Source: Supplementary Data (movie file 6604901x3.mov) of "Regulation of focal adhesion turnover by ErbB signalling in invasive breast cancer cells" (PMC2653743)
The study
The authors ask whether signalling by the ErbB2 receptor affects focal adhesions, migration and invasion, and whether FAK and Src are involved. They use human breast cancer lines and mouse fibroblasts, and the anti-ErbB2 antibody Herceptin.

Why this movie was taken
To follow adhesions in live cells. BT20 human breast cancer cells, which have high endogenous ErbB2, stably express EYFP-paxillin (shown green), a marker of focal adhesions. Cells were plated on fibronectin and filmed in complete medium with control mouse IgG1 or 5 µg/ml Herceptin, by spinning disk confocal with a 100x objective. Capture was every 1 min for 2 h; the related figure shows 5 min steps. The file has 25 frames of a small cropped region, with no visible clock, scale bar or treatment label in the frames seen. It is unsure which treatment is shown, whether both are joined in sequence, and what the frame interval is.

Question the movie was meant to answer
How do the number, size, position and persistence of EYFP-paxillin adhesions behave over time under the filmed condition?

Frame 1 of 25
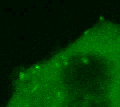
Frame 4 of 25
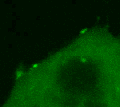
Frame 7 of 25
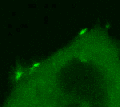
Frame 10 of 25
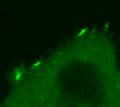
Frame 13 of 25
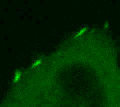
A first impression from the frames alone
Anchor hand-off: the tip adhesion is lost as two neighbouring adhesions gain paxillin. Seen: the tip adhesion dims over frames 1-4 and is gone by frame 5. Over the same frames the flank adhesion goes from a faint smear to a strong streak, most sharply between frames 3 and 4, and a spot at the far corner becomes clear in frame 5 and brightens to frame 9. This happens while the diffuse pool is dimming, so the gain is not a general brightening. Established knowledge: many adhesions recruit proteins when actomyosin load on them rises. Inference: releasing the tip may shift load to the two remaining points of the bulge and reinforce them. The notes describe these events but not as one coupled exchange. One instance cannot show causation.

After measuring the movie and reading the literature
Cell tip anchor fades while edge anchors strengthen
In the one cell filmed, a small anchor at a retracting tip is lost as its two neighbours gain paxillin, but two anchors far along the same edge gain too, though less, so a private hand-off between neighbours is not shown.

First the limits: this is 1 cell and 1 tip-loss event, with no second movie, force signal, actin label, z-stack or ablation. Cause cannot be tested.

What is seen holds up. A small paxillin spot at the tip of the upper bulge fades 53, 38, 33, 19 over frames 1-4 and is gone by frame 5. The flank adhesion is flat for three frames, steps from 42 to 74 at frame 4 and reaches 115 by frame 10. The far corner is at noise until frame 4 and reaches about 60 by frames 9-10. The rises survive four filter settings, and cytoplasm dims meanwhile. One caution: the corner shows no net raw gain over frames 1-3 (44 to 45), because it began inside bright cytoplasm that withdrew; its raw signal falls to 20 and then recovers to about 50.

The first reader left out the other end of the edge. All 4 of 4 edge adhesions gain contrast. Left2, 97 pixels from the tip, gains x1.5 in contrast and x1.33 raw; left1, 81 pixels away, only x1.2-1.3 and x1.12. Near adhesions show larger fold gains (x2.1-3.8). So the response is not private to the bulge, but neither is it uniform. Left2 precedes the corner at half-rise, a lead that disappears at some thresholds.

The edge right of the tip withdraws by about 12 pixels as the tip is lost. I prefer corner retraction with edge adhesions maturing at the same time (about 0.5; inferred). Local hand-off (0.17), cell-wide load redistribution (0.13) and focus shift (0.15) remain open. In needle-sheared fibroblasts, adhesion rupture raised traction on nearly all other patches, so distance does not exclude load transfer. But growth is a poor gauge of tension: its rate was unchanged when tension fell by 75%.

Focus is a real concern. Interior spots vanish in the movie but similar ones remain in the printed panels at 10 min, so the section or processing differs, and my edge-width test was inconclusive. The panels still show tip loss, flank growth and corner appearance, so focus alone is unlikely.

Fig 4D lower row is this cell and marks it as Herceptin-treated. The control row contains no usable tip-loss event. The paper reports larger, peripheral, stable adhesions but not this exchange. What remains new is the co-timing in one cell, an ordinary episode of adhesion turnover unless traction or ablation data follow.

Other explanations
1. Local load hand-off. For: tip declines first, flank flat until frame 4, near adhesions have the largest fold gains. Against: left2 gains x1.5 at 97 px and rises one frame after the flank; corner has no net raw gain over frames 1-3; step-to-step correlations with the tip are weak (-0.29 flank, +0.21 corner, nine steps). No force data. About 0.17.
2. Cell-wide load redistribution after tip loss. For: in needle-sheared fibroblasts, traction rose on all other patches but one after rupture, so distant gains do not exclude load transfer. Against: that rupture was forced and involved several patches; here one small spot was lost and left1 hardly changed. About 0.13.
3. Focus shift or plane change. For: interior spots vanish in the movie but similar spots remain in Fig 4D at 10 min, so section or processing differs. Against: Fig 4D also shows tip loss, flank growth and corner appearance. The edge-width test was inconclusive: the measured edge broadens (3-5 to 4-10 px), which may be thin protrusions or defocus. No z-stack, so it cannot be settled. About 0.15 as main cause; it probably alters the amounts.
4. Contrast revealed by retraction. Explains the corner's early appearance (raw signal falls 45 to 20 in frames 3-4), not its later rise nor the flank. About 0.05.
Bleaching or display scaling cannot produce raw flank and left2 gains while cytoplasm dims, but may shape the decline after frame 10.

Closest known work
Nearest: PMC8964583 (opened). Fibroblasts sheared with a microneedle; after adhesion patches rupture, traction rises on nearly all other patches. Same: loss of adhesions followed by change at those remaining. Differs: forced rupture, traction measured, no paxillin gain shown in the passages read. Left as new: only the co-timing of one spontaneous small tip loss with paxillin gains in one cell.
PMC4167701 (opened): filopodial adhesions mature or come apart with local protrusion and retraction cycles. Differs: beta3-integrin, spreading rat fibroblasts, no neighbour exchange in passages read.
PMC5988567 (opened): neural crest adhesions near a contact disassemble through Src/FAK and load moves to the cell-cell junction. Differs: target is a cell-cell contact.
PMC3726642 (opened): adhesion growth rate is unchanged with tension cut by 75%, a warning against reading growth as load.
PMC2653743 (opened): source, Fig 4D, same cell.

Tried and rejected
Hand-off private to the bulge: not supported, since left2 also gains. Narrowed on recheck: a firm claim that left2 rises before the corner holds at the 50% threshold but ties at 30% in two of four filters and at 70% in all; equal strengthening of all edge adhesions is also withdrawn, as left1 gains x1.12 raw. Frame-to-frame correlations are too noisy; level correlations with the tip (-0.67 to -0.93) mostly reflect shared trends. A transient protrusion spot beside the flank (frames 17-19, peak 17, below the largest noise peak) was too weak to serve as a second loss event. Edge width as a focus test was inconclusive. Ten literature searches found no paper on spontaneous exchange between neighbour adhesions; this does not prove absence.

